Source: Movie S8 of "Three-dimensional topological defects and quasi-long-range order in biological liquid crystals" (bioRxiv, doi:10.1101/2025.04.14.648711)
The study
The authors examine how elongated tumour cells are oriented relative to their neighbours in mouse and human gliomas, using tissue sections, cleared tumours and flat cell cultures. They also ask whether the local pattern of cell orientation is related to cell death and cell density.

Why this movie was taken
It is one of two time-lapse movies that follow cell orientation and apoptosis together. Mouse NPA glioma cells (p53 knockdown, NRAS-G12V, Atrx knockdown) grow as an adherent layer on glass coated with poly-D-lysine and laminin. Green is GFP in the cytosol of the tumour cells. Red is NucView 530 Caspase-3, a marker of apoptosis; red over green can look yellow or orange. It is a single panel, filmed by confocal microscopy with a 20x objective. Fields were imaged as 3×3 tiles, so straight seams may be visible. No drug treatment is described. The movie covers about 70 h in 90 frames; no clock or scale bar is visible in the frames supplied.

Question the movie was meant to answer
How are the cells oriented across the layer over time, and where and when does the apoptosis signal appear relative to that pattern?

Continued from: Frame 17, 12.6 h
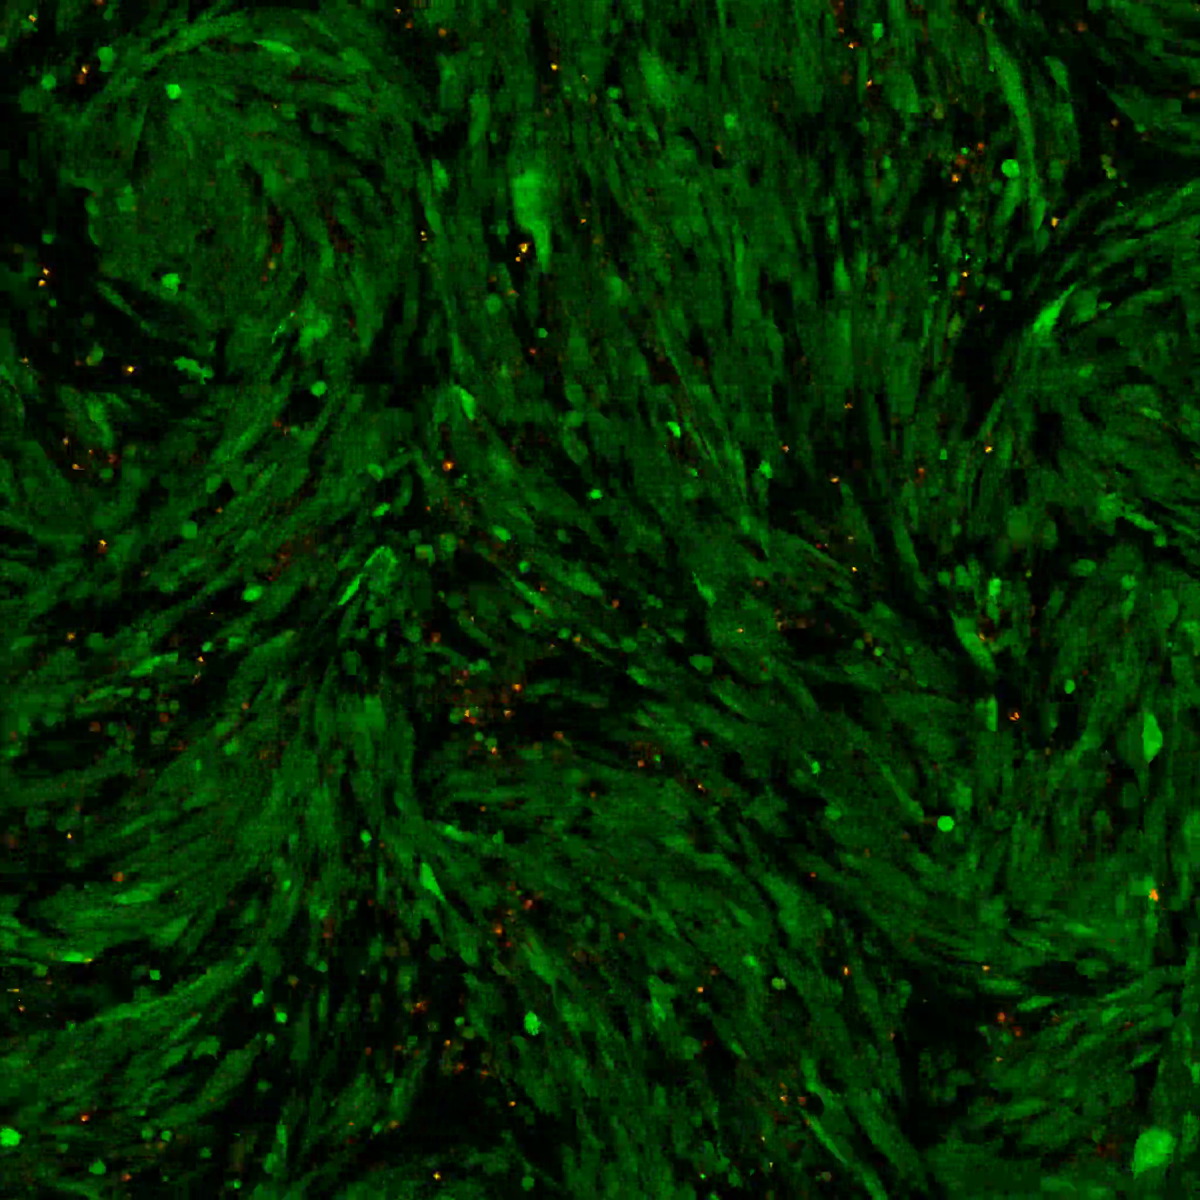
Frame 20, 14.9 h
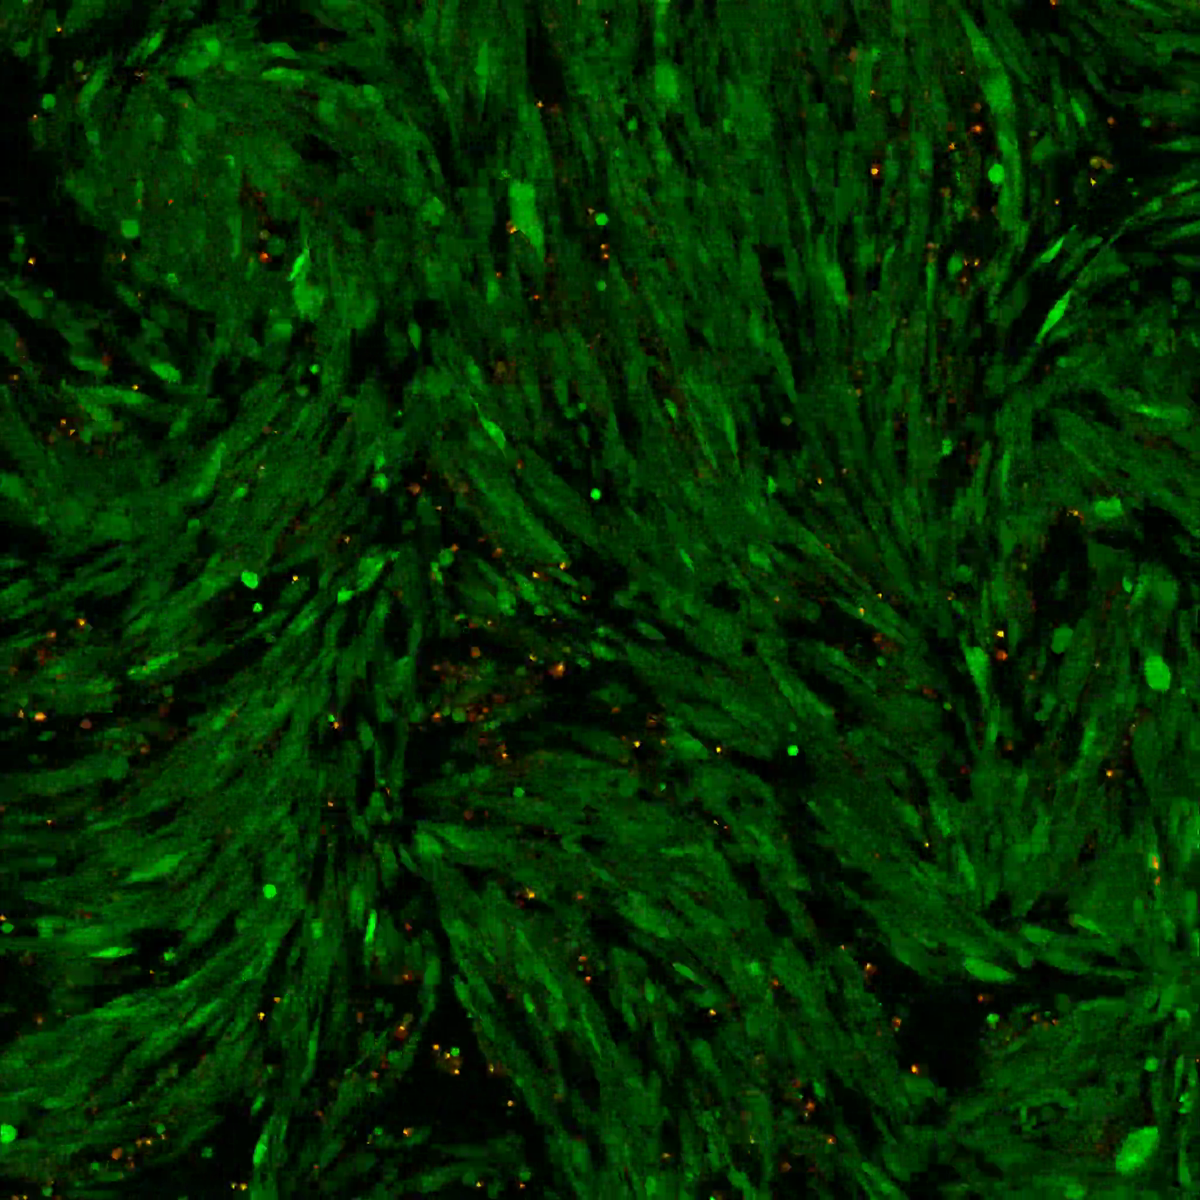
The glioma cells are stretching and bundling into more distinct streams, and the central band that had merged by 6.3 h is splitting again. From 13.4 h, dark clefts open along its length. By 14.9 h the band's lower end has frayed into slender cells, and the oblique stream on its right fans away from a narrow convergence. Cells on either side probably pull along diverging axes, so tension and crawling would part the layer where orientations disagree; cell loss could also contribute. Clefts widen in the lower layer and beside the right-central stream, while elongated cells partly fill the space at the whorl's lower left margin.

Small rounded GFP bodies become fewer, yet compact NucView spots keep increasing by about a third from 12.6 h, now gradually rather than in one step, so real death is being added to whatever the focus shift contributed. NucView stays concentrated in the gap-rich patch beside the band, perhaps because dead-cell debris lingers there. Scattered specks in aligned streams and one persisting inside the whorl still prevent assigning death to defects alone.

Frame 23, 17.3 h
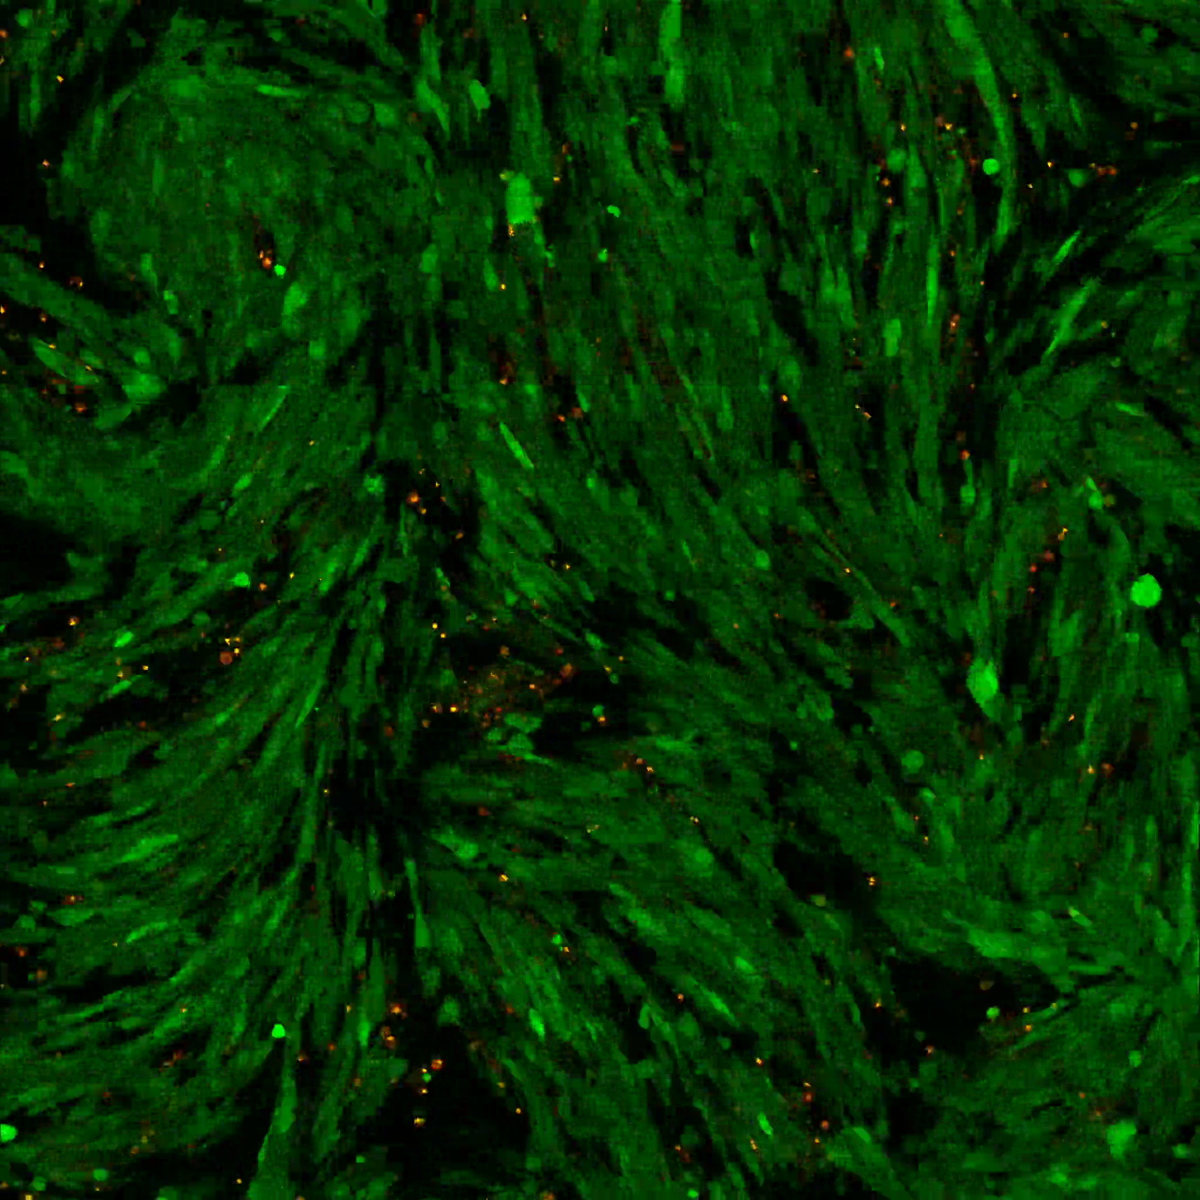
The glioma cells are pulling apart at the fan-like convergence, where the lengthwise band meets the oblique stream on its right. From 16.5 h the tips of the fan draw back, and by 17.3 h a cell-poor hole occupies the meeting point. Few NucView specks appear in the hole as it opens, so retraction along diverging axes probably explains it better than local death, though dead cells could have detached unlabelled. The debris patch just above persists, and another NucView cluster lingers in the cleft below the band.

In the loosened layer left of the band, a dim rounded NucView body lies against a compact GFP-bright cell at 16.5 h. By 17.3 h the GFP-bright cell is gone and the site holds a brighter NucView body with three compact specks. This is probably an apoptosis, although the body was already caspase-positive beside that cell and may be a different one. NucView also brightens inside the whorl, beside a small gap, while its arcs stay dense and smooth. Elsewhere, cells narrow the lower-right cleft as new gaps open nearby. Death thus continues in both ordered and sparse regions.

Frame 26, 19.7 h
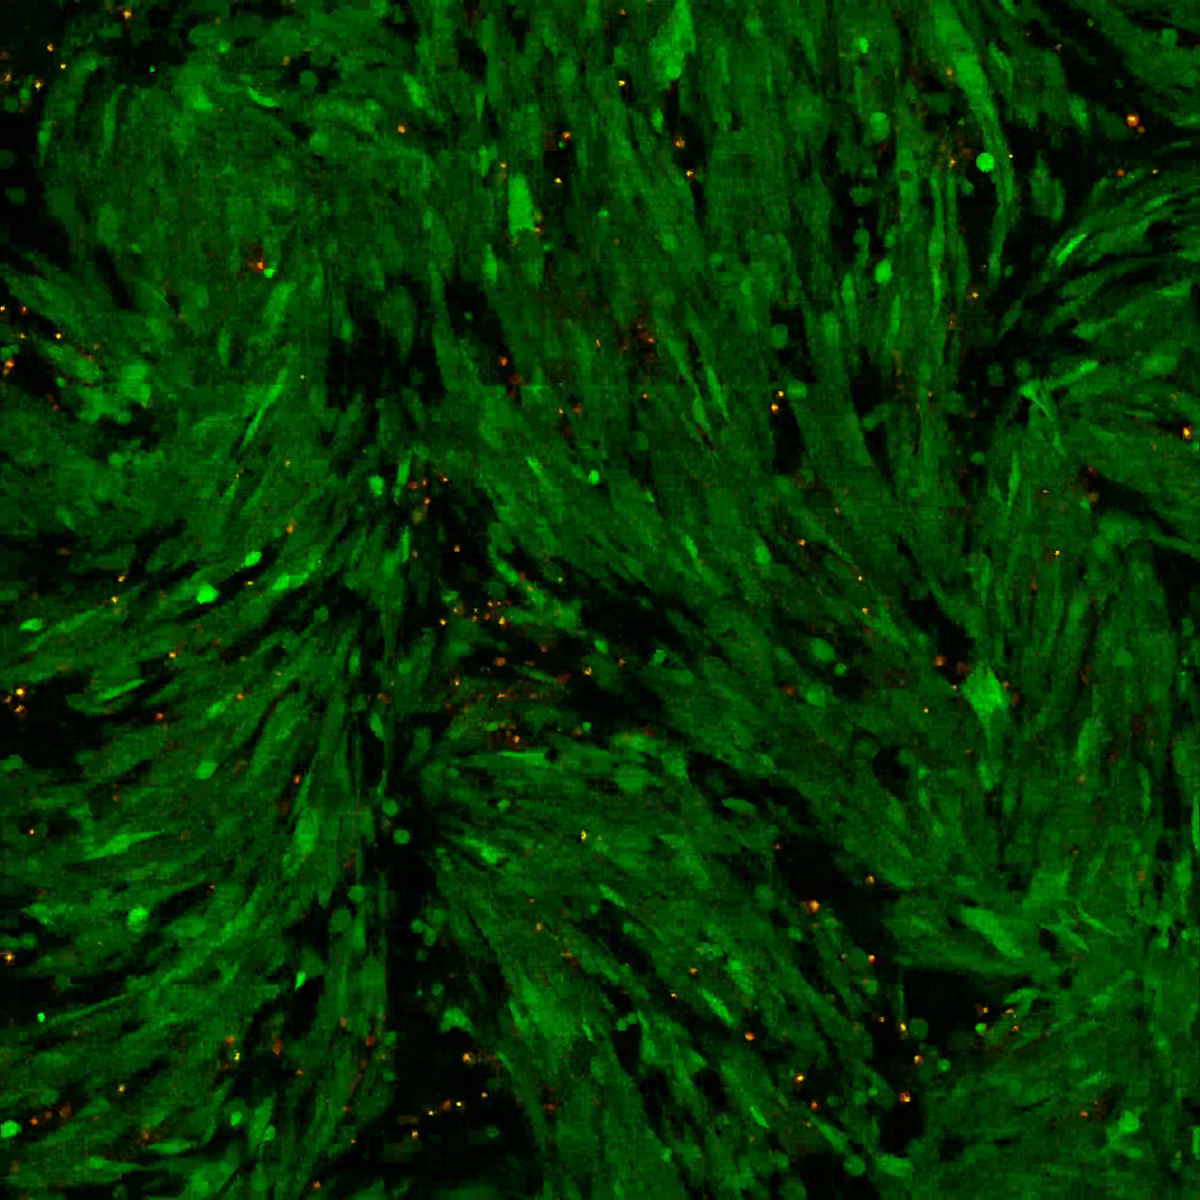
The glioma cells are turning the hole at the fan-like convergence into a long split between the two streams. By 18.1 h slender cells bridge much of the original hole, so it was not a fixed void. The opening shifts to the fan's side and, by 19.7 h, runs down to the lower cell-poor patch. Both streams keep their diverging axes, so cells probably pull away from a weak boundary as others crawl in.

Rounded GFP-positive, mostly NucView-negative cells appear in this cleft at 19.7 h; they may be detaching, dividing or not yet caspase-positive. A second gap widens below the whorl, again with little NucView, suggesting that gaps can open without detectable local apoptosis.

Left of the band, the newly apoptotic body breaks into specks that fade, supporting that reading. The whorl's NucView signal dims, while a bright cluster appears in the left-edge cleft by 18.9 h and persists. Death remains scattered.

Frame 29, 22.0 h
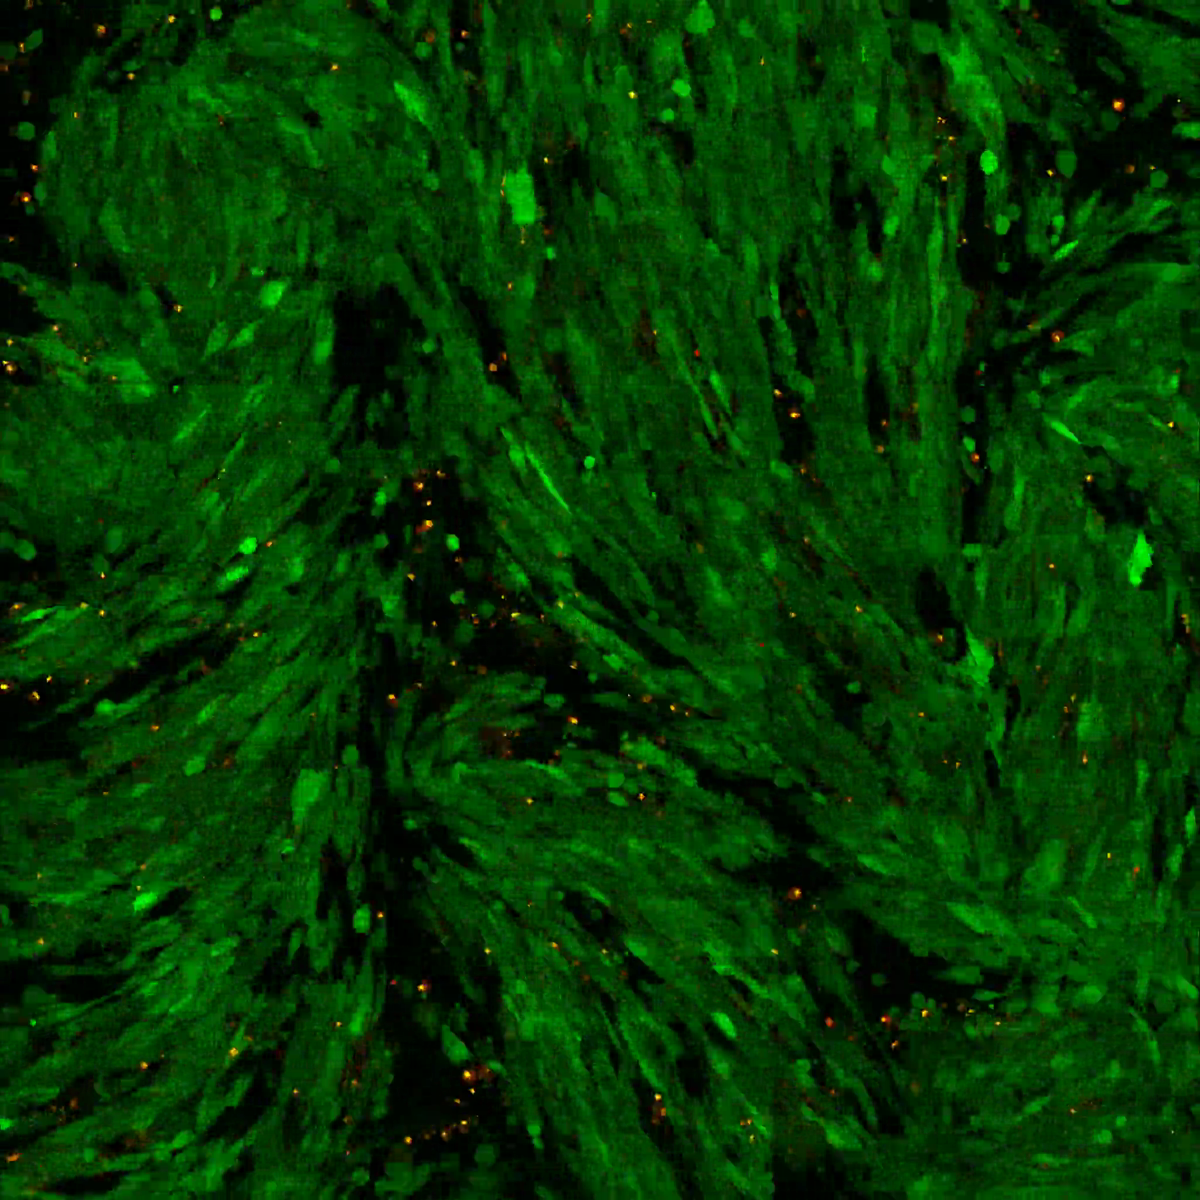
The glioma cells are reshaping the fan-like convergence: the oblique stream's upper end bends into an arch as adherent cells withdraw from the debris patch above it. The arch emerges by 21.2 h and is clearer at 22.0 h, with cells at its tip reaching back toward the lengthwise band. This narrows the split there, while the cleft stays open below. The measured orientation field places the comet-shaped (+1/2) defect at this curved end and the trefoil (-1/2) defect in the debris patch, close to where both lay at 0 h. The arch therefore makes a long-standing defect visible rather than creating one. Cells probably bend because they crawl along neighbours and pull around a free edge.

The emptied patch now holds more rounded, mostly NucView-negative cells among persistent specks, so detachment may add to retraction. NucView marks dead material there without showing that death opened the space.

A long cleft also opens between the lengthwise and fanning streams at upper right, with only scattered specks. The whorl loses its last conspicuous NucView focus by 21.2 h and keeps smooth arcs, suggesting that the dense layer tolerates local death, probably by clearing debris.

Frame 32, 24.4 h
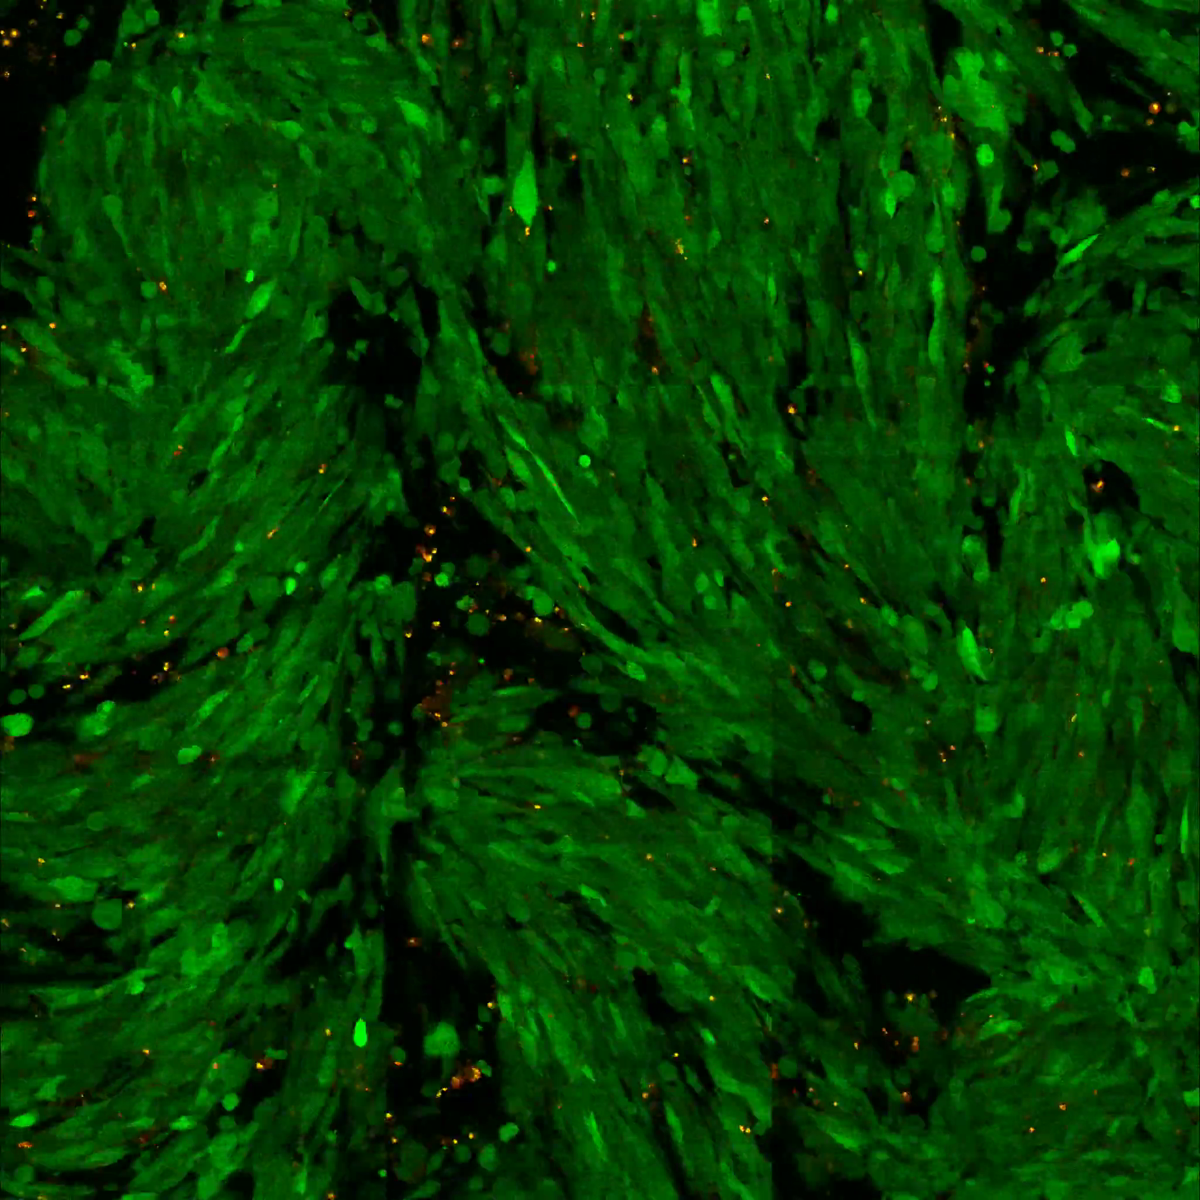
The glioma cells are still opening and re-bridging the boundary at the fan-like convergence, while clefts deepen elsewhere. A hole opens just below the fan's tip by 23.6 h; within about 0.8 h a spread cell and slender neighbours partly cross it, yet the cleft farther down stays open. Such quick reversals fit cells pulling and crawling better than tissue loss through death.

The gap behind the arch widens toward the right, leaving a short, blunt cap, but the comet defect stays at the stream's tip, so the defect outlasts the outline of the arch. A large cleft also clears in the lower-right layer, with only a few specks along its lower edge.

Rounded, NucView-negative cells become more numerous in the emptied patch and left-edge clefts, suggesting continued detachment, although less grainy images from 23.6 h may reveal more of them. Caspase-3 activity shows no clear overall rise, but its place is not random. From 11 to 24 h, NucView covers about three and a half times more area around trefoil defects than away from defects, and nearly twice as much as in places with equally sparse cells, whereas comet defects have less than half. Low density thus explains part of the pattern, not all, although lingering debris and few defects limit this.

